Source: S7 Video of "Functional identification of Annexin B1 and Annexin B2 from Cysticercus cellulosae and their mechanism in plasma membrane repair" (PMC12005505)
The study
The authors clone annexins B1 and B2 from Cysticercus cellulosae, the larval stage of Taenia solium, and test their location, their effect on clotting, their lipid binding and, in cultured mouse cells, whether they affect how the plasma membrane responds to injury.

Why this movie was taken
It is the fluorescence view of a C2C12 mouse myoblast-line cell (cultured in differentiation medium) transfected with the annexin B2 gene, in medium with calcium. A 405 nm laser irradiated a 1–2 µm circle (100% power, 40 s); the arrow tip marks the injury site. Green is FM1-43, a dye in the medium that fluoresces when it sits in membrane and is used to follow membrane integrity; annexin itself is not labelled. Single panel, 60× objective, Olympus FV3000. Stated imaging: three times before injury, then every 10 s for 6 min. Printed clock, read as min:s, runs from -00:30 to 06:00, with injury at 0. Scale bar 5 µm.

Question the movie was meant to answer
How does FM1-43 signal in the cell behave over time and space after a laser injury when annexin B2 is expressed and calcium is present?

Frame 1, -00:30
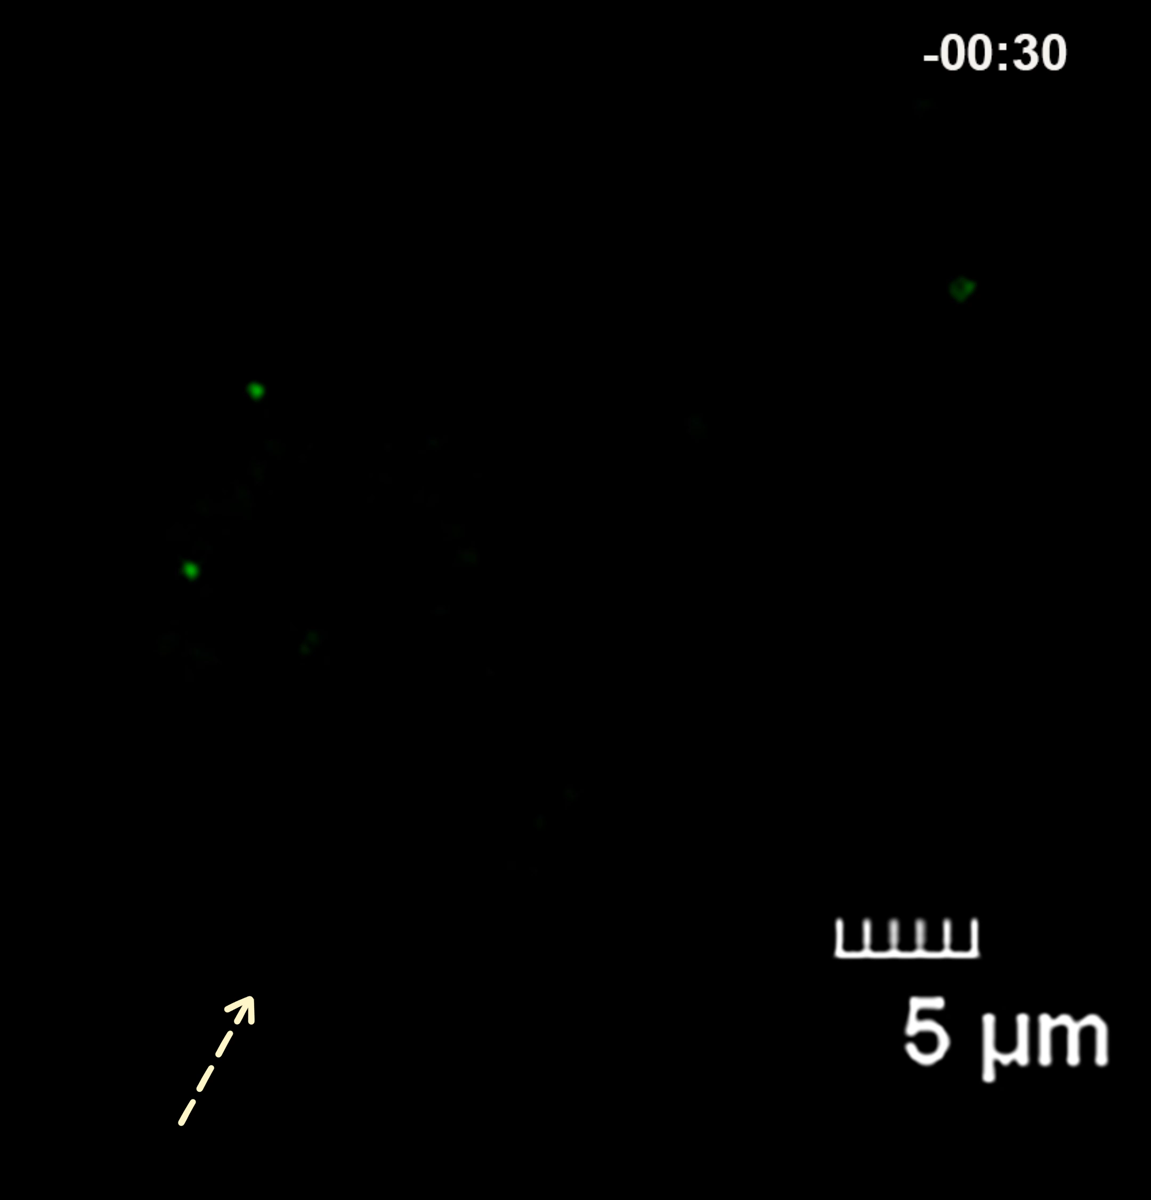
The C2C12 myoblast is still intact and keeps FM1-43 out of its interior. The dye inserts reversibly into the outer leaflet of the plasma membrane, fluoresces there, and cannot readily cross a sealed bilayer. A hole would let it reach the far larger area of internal membrane, such as ER, vesicles and nuclear envelope, so signal inside the cell reports how much dye has entered and, indirectly, how long the breach stays open.

In other cells, calcium rushing through a wound recruits annexins to acidic phospholipids at its edge, where they help cap, fold or fuse membrane, alongside vesicle fusion, shedding and endocytosis. The experiment asks how dye entry unfolds when the tapeworm's annexin B2 is expressed and calcium is available. Annexin is unlabelled, so its action can only be inferred, and only by comparison with control cells.

Thirty seconds before injury, the cell interior is almost dark, with no signal at the arrow-marked target, which the companion bright-field view places at the free, filopodia-bearing tip of the cell. A second rounded body, probably a neighbouring cell, adjoins its other end. Even the plasma membrane is too dim at this display setting to trace. The bright spots on the cell's flank are probably endosomes that took up dyed membrane, or debris stuck to the surface. The most distant spot is a loose particle in the medium, beyond the cell edge. Very faint traces also mark the flank and the far side of the cell; none suggests a leak.

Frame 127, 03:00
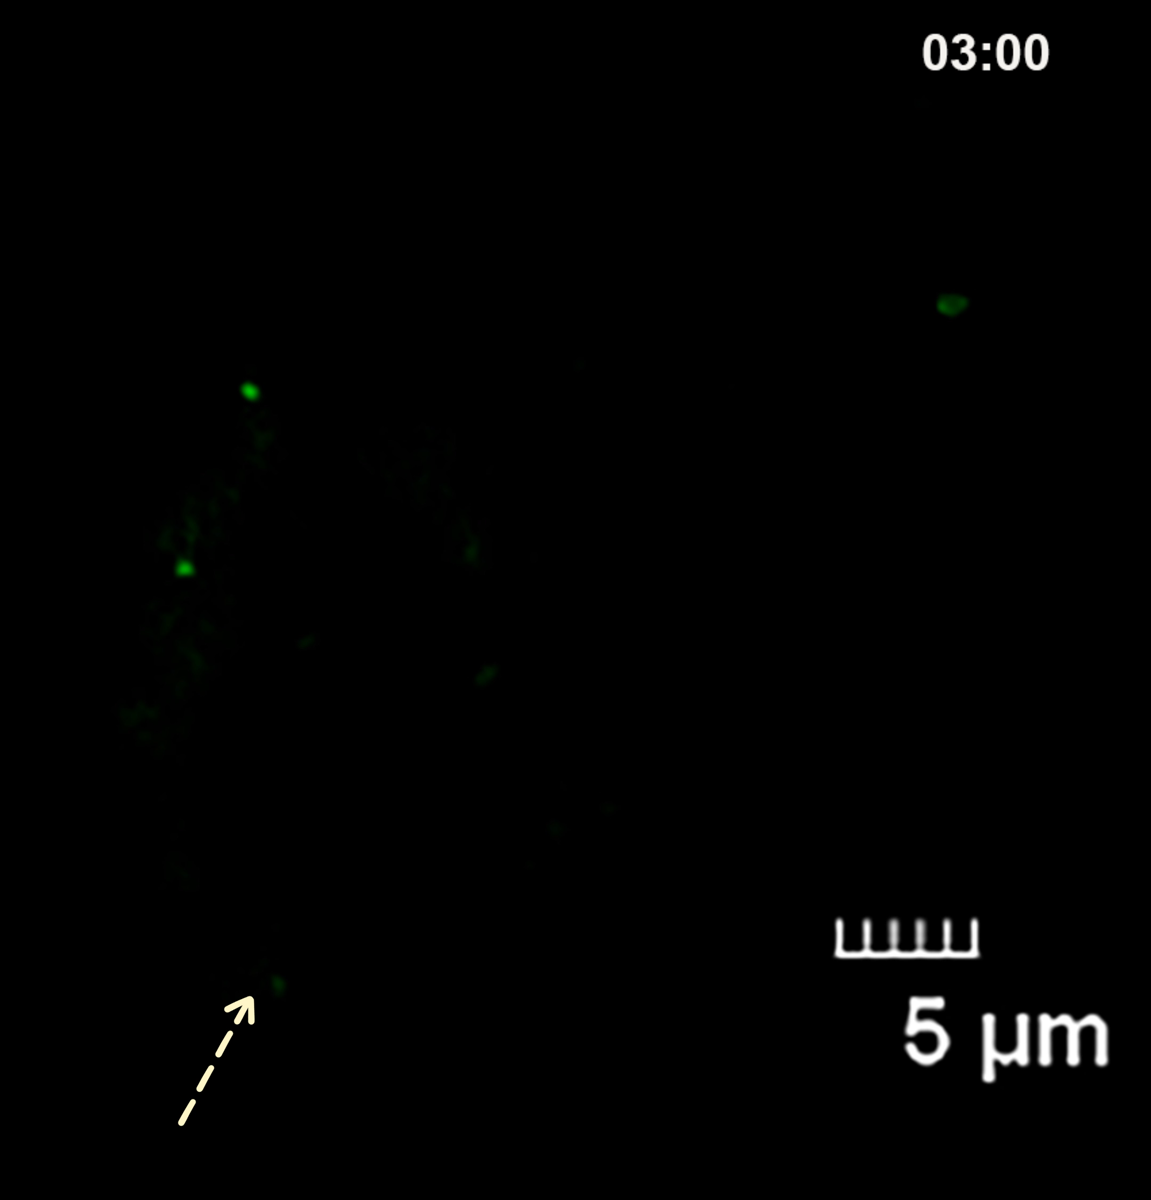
The injured myoblast shows no flood of FM1-43: three minutes after irradiation most of its interior is still dark, so little dye has reached its internal membranes. The laser did alter the cell: the companion bright-field view shows the filopodia-bearing margin changed at 00:00 and a refractile clump at the tip by 01:50. That makes a complete miss unlikely but does not prove a rupture, and without control cells annexin B2 cannot be credited.

The earliest new membrane signal is at the wound. A submicron spot about 1 µm from the arrow tip is just detectable at 01:10, definite by 01:30 and about five times stronger by 03:00, where the clump sits. It could be membrane gathered, folded or internalized during repair. Mottled signal on the flank and far side, 8–20 µm away, passes its pre-injury level only at about 02:10–02:20, yet 4–7 µm from the wound the cell stays almost dark. The wound responds first, but no continuous front links it to the distant signal, so slow endocytic uptake is possible there.

Dye loading was already under way, since signal rose by about a fifth between -00:30 and -00:10. At 00:00 every spot, including the loose particle outside the cell, dimmed to about a seventh of its brightness or less, and recovered by about 03:00. Bleaching followed by dye exchange, or a focus shift, must therefore explain part of the later rise, and early dye entry may have been hidden below the display floor.

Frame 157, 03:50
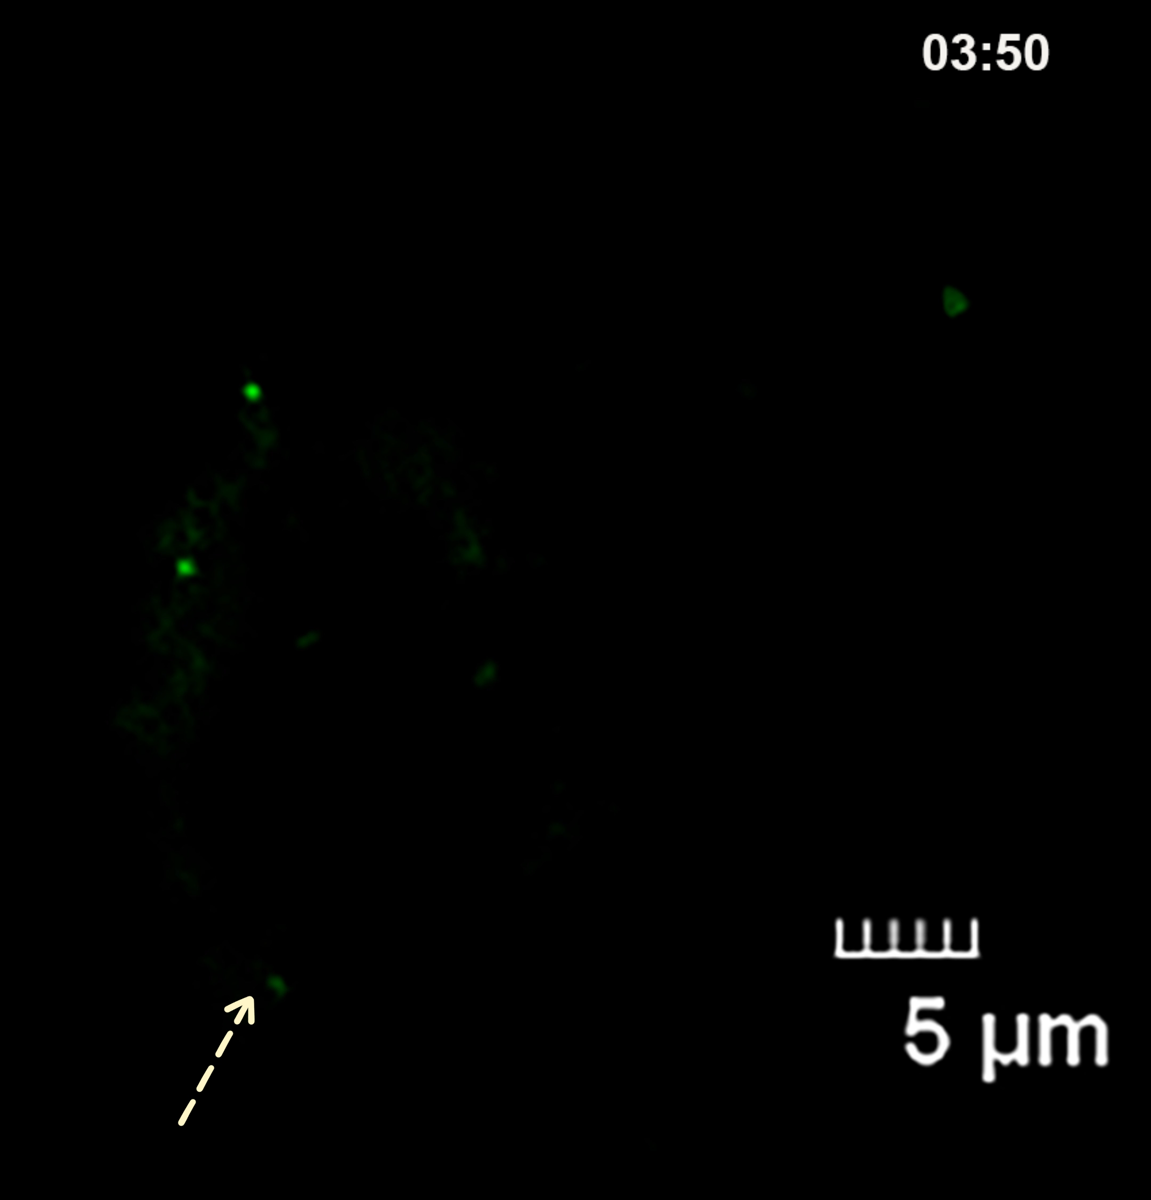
The myoblast continues to accumulate FM1-43 slowly, with no sudden flood that would suggest a large hole reopening. Over these 50 s, the mottled band along the flank and the arc across from it, 8–20 µm from the wound, brighten two- to threefold into a fine, patchy mesh. This is probably dye on vesicles, endosomes or ER, since the dyed strands enclose dark, granule-sized holes and the bright-field view shows closely packed granules there; dyed plasma membrane folds in the focal plane could look similar. The dark area between band and arc is wider than the nucleus: in bright field it holds a smooth, round, nucleus-like region several micrometres across plus granular cytoplasm that carries no detectable dye.

The spot beside the injury stays in place and about doubles in brightness, and faint traces appear within about 2 µm of it. Membrane is therefore still being added or dyed at the wound at a pace similar to the mesh, but no cap spreads from it, and the nearly dark gap between wound and mesh still argues against a simple leak front. A small residual leak, endocytosis and continued recovery from the dimming at injury all remain possible.

The distant particle changes outline without travelling or clearly brightening; it lies in the medium beyond the cell edge and is probably debris.

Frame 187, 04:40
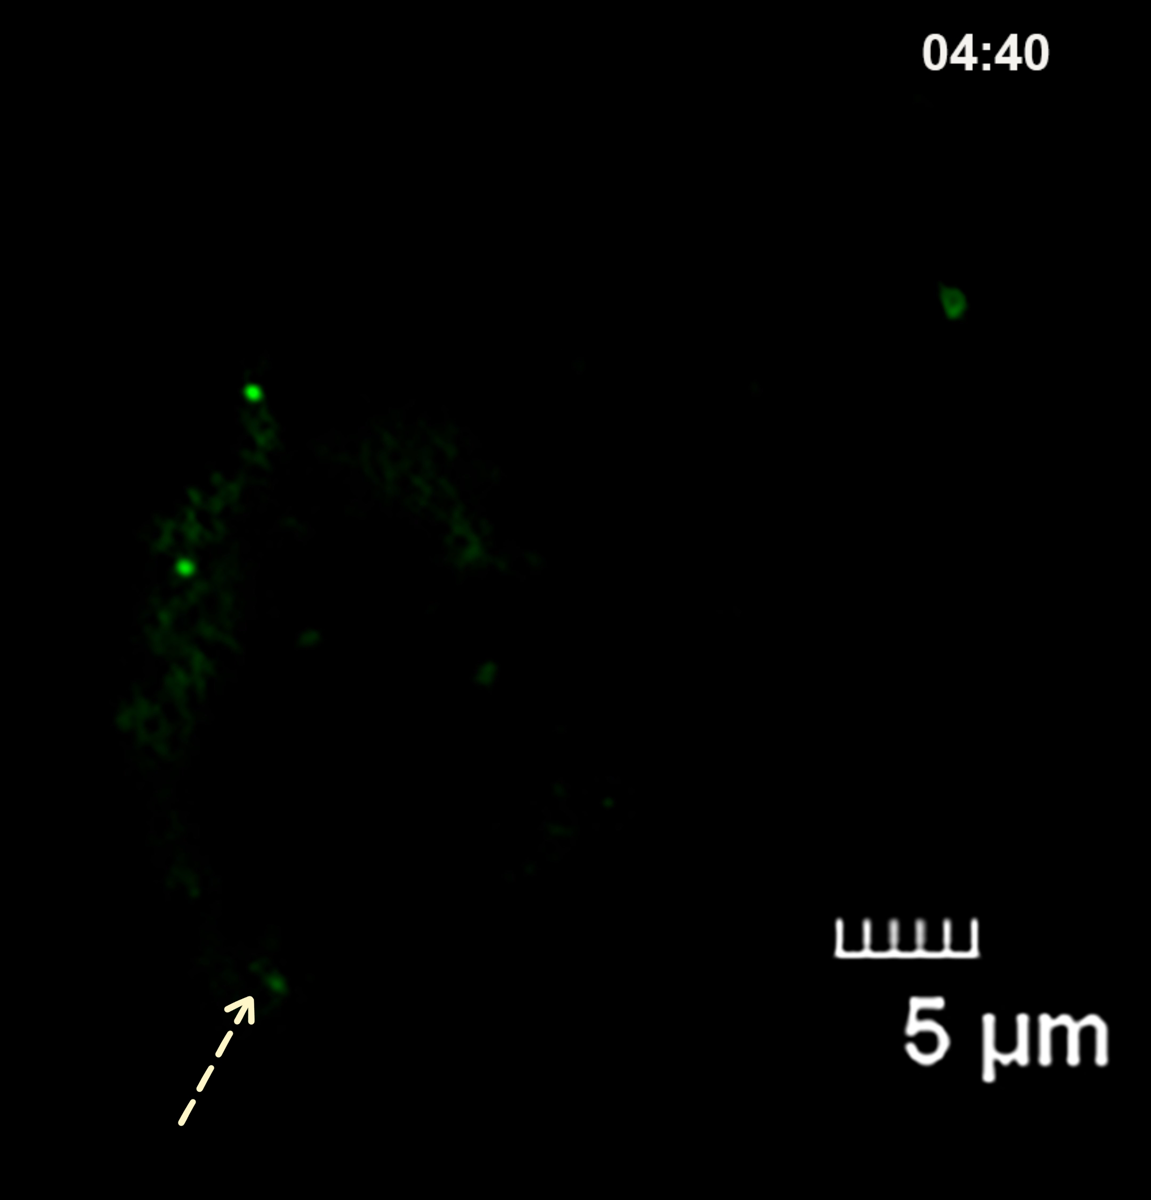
The myoblast keeps taking up FM1-43, somewhat faster than in the previous 50 s, though without any burst that would mark a reopened wound. The meshes about 8–20 µm from the injury roughly double together, mostly within the regions they already occupied, with no front advancing from the wound. Part of the apparent quickening may arise because faint membrane is only now clearing the display's dark floor. The pattern favours dye gradually loading existing membrane, by endocytosis or a small residual leak that feeds internal membranes. Dye-rich membrane folds at the surface remain possible.

The compact spots brighten too, by about 10–25%, and so, unevenly, does the loose particle outside the cell. A shared gain, such as dye still re-equilibrating after the dimming at 00:00, therefore contributes, but it is much smaller than the mesh's rise, so most of that rise is probably the cell's own.

At the wound, the small spot gains about 40% and patches beside it become clearer, fitting more dyed membrane there, perhaps folded or internalized. It remains a local deposit. Most of the interior stays dark, consistent with limited entry, but whether annexin B2 limits it still needs the control cells.

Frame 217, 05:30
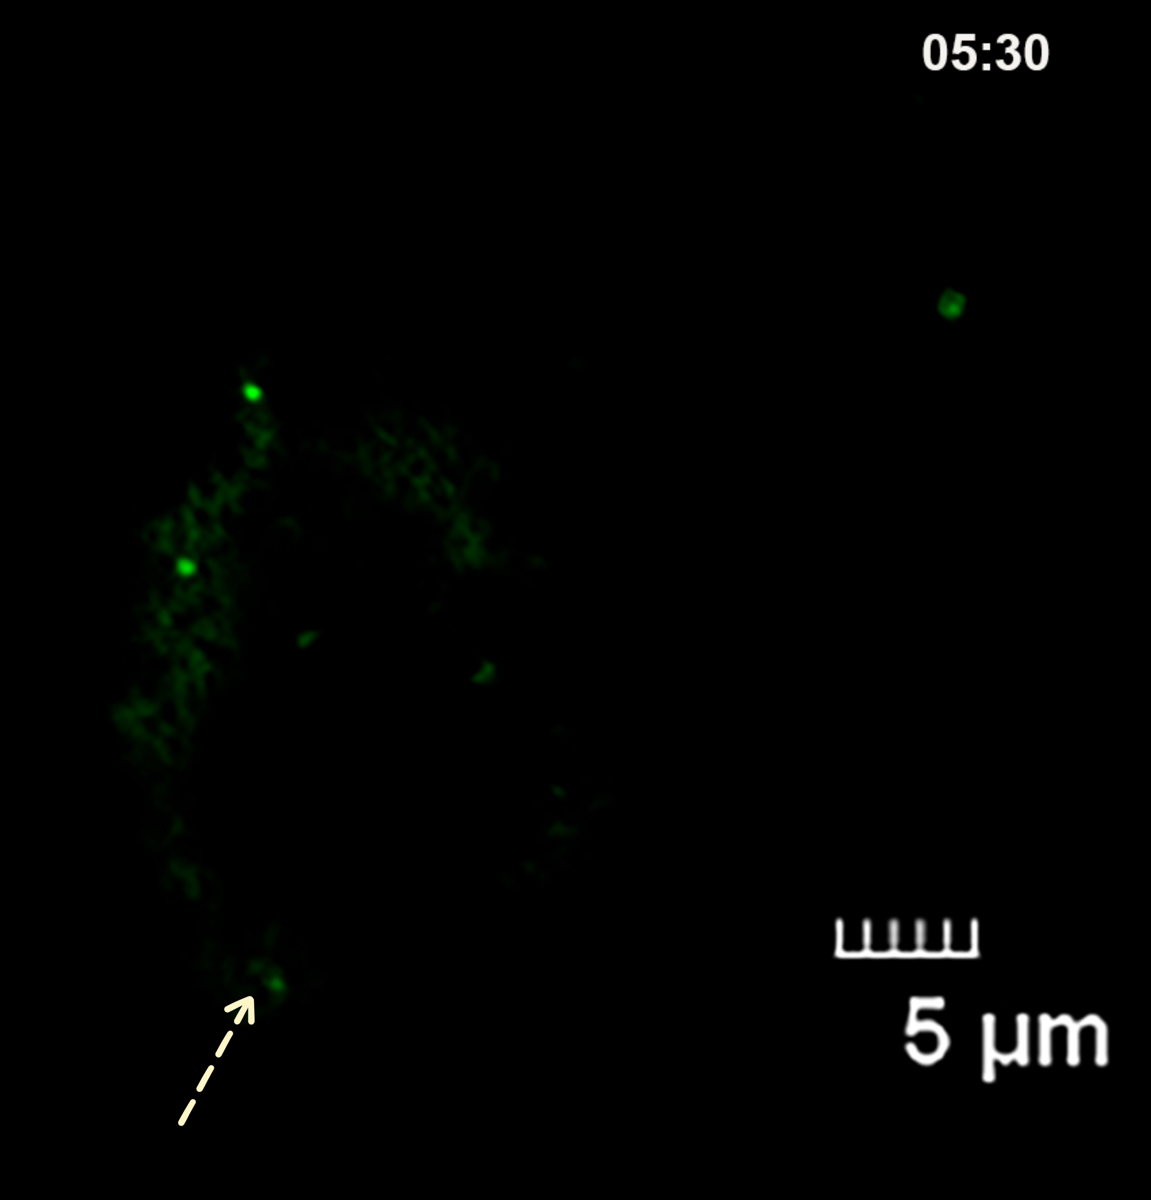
The myoblast is still gaining FM1-43 at five and a half minutes, steadily and without a burst. In human myotubes with normal annexin A6, dye entry through a micrometre-sized laser wound ends within about 80 s as the membrane reseals (PMC7409186), so this continued rise means either that a small leak persists or that endocytosis carries dyed membrane inward through a largely closed surface. The adjoining cell body, whose granular cytoplasm is also partly in focus in bright field, forms no comparable mesh. That leans toward a cause specific to the injured cell, although even the faint pre-injury traces were confined to it.

The meshes brighten by about half within almost the same borders, as fast as before. The two dim spots at the margin of the nucleus-like region also brighten, whereas the particle outside the cell ends near its earlier level, so a rise shared by the whole field no longer explains much of the gain. Patches 4–7 µm from the wound nearly double, partly bridging the gap to the nearer mesh. They follow the mesh rather than precede it, so they do not mark a front spreading from the injury.

At the wound the compact spot has levelled off, but the membrane around it gains more than half again in brightness, so local dyeing or gathering of membrane continues and broadens. The dark centre shows no continuous dyed rim, which argues against extensive loading of the nuclear envelope.

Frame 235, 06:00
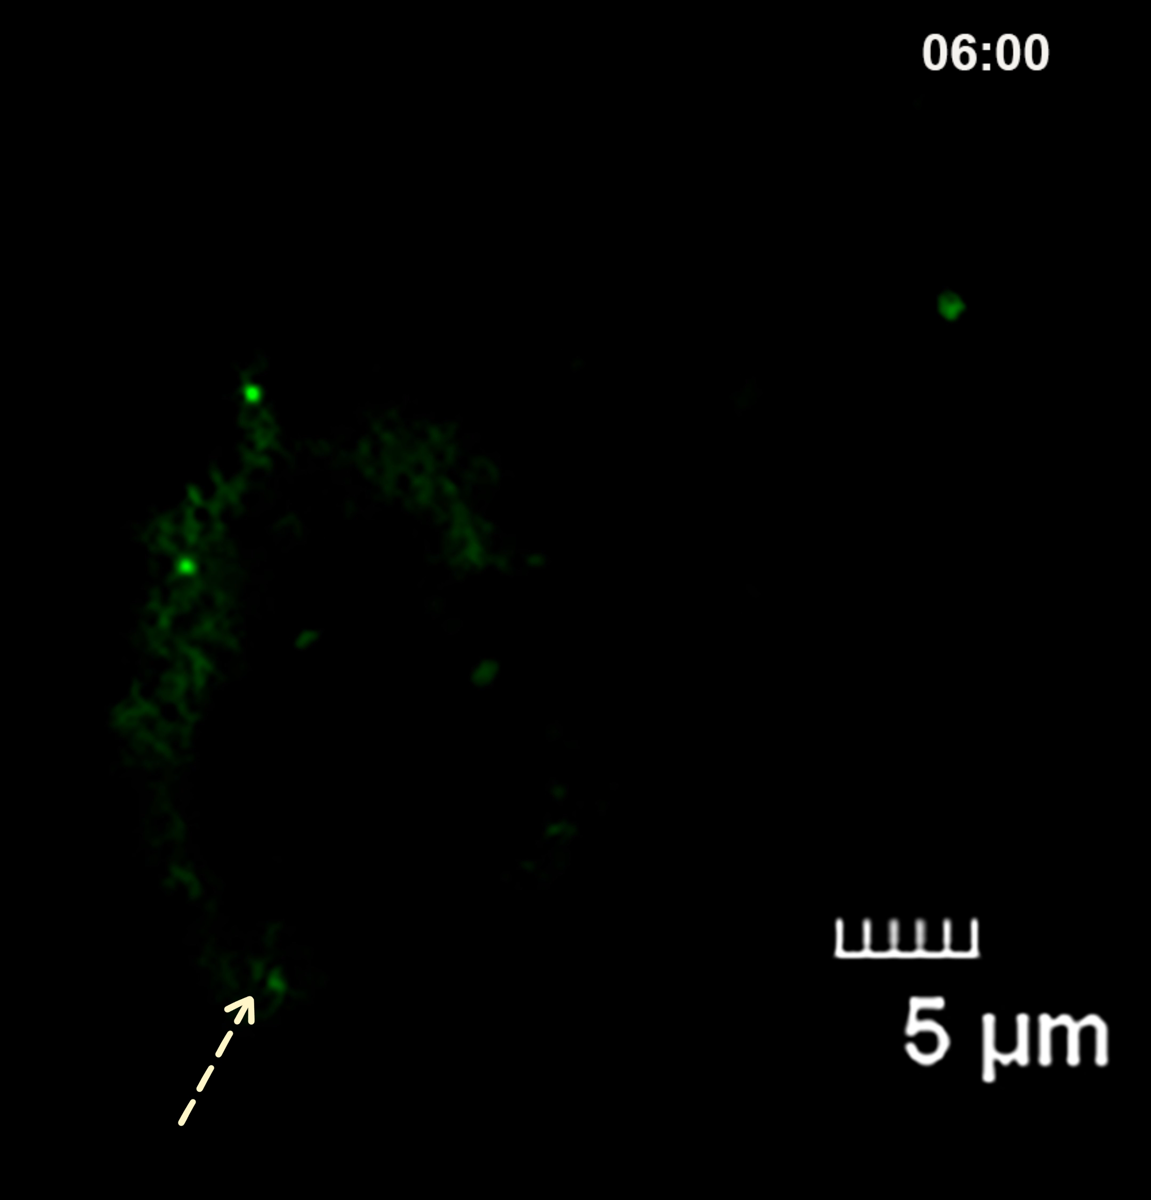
The myoblast ends the recording still gaining FM1-43. In these last 30 s the flank mesh brightens by almost a fifth, and the arc and the area around the wound by more than a quarter, at rates equal to or above those of the preceding minute. In other injured myoblasts a plateau is read as successful repair and an unabated increase as failure (PMC7432481). This cell reaches no plateau, so the movie does not show that the membrane has sealed, although endocytosis or slow dye equilibration could keep signal rising in a sealed cell. The loose particle outside the cell stays level meanwhile, so the gain is not a field-wide brightening.

The mesh keeps its borders and its strands stay largely in place, so dye is loading stable membrane rather than travelling on moving carriers.

At the wound, the deposit and the patches around it brighten and now nearly join the flank mesh, but no compact cap appears. In bright field the margin there bears a thin, beaded protrusion several micrometres long, which the dye does not trace; it may be membrane being extended or shed. The dark central region still has no dyed rim.

Over six minutes, then, dye entry was slow and limited, first visible at the wound but largest in total along the flank and far side. That fits a small breach with a persistent leak, or closure followed by endocytic uptake. One cell with unlabelled annexin cannot say what annexin B2 contributed.

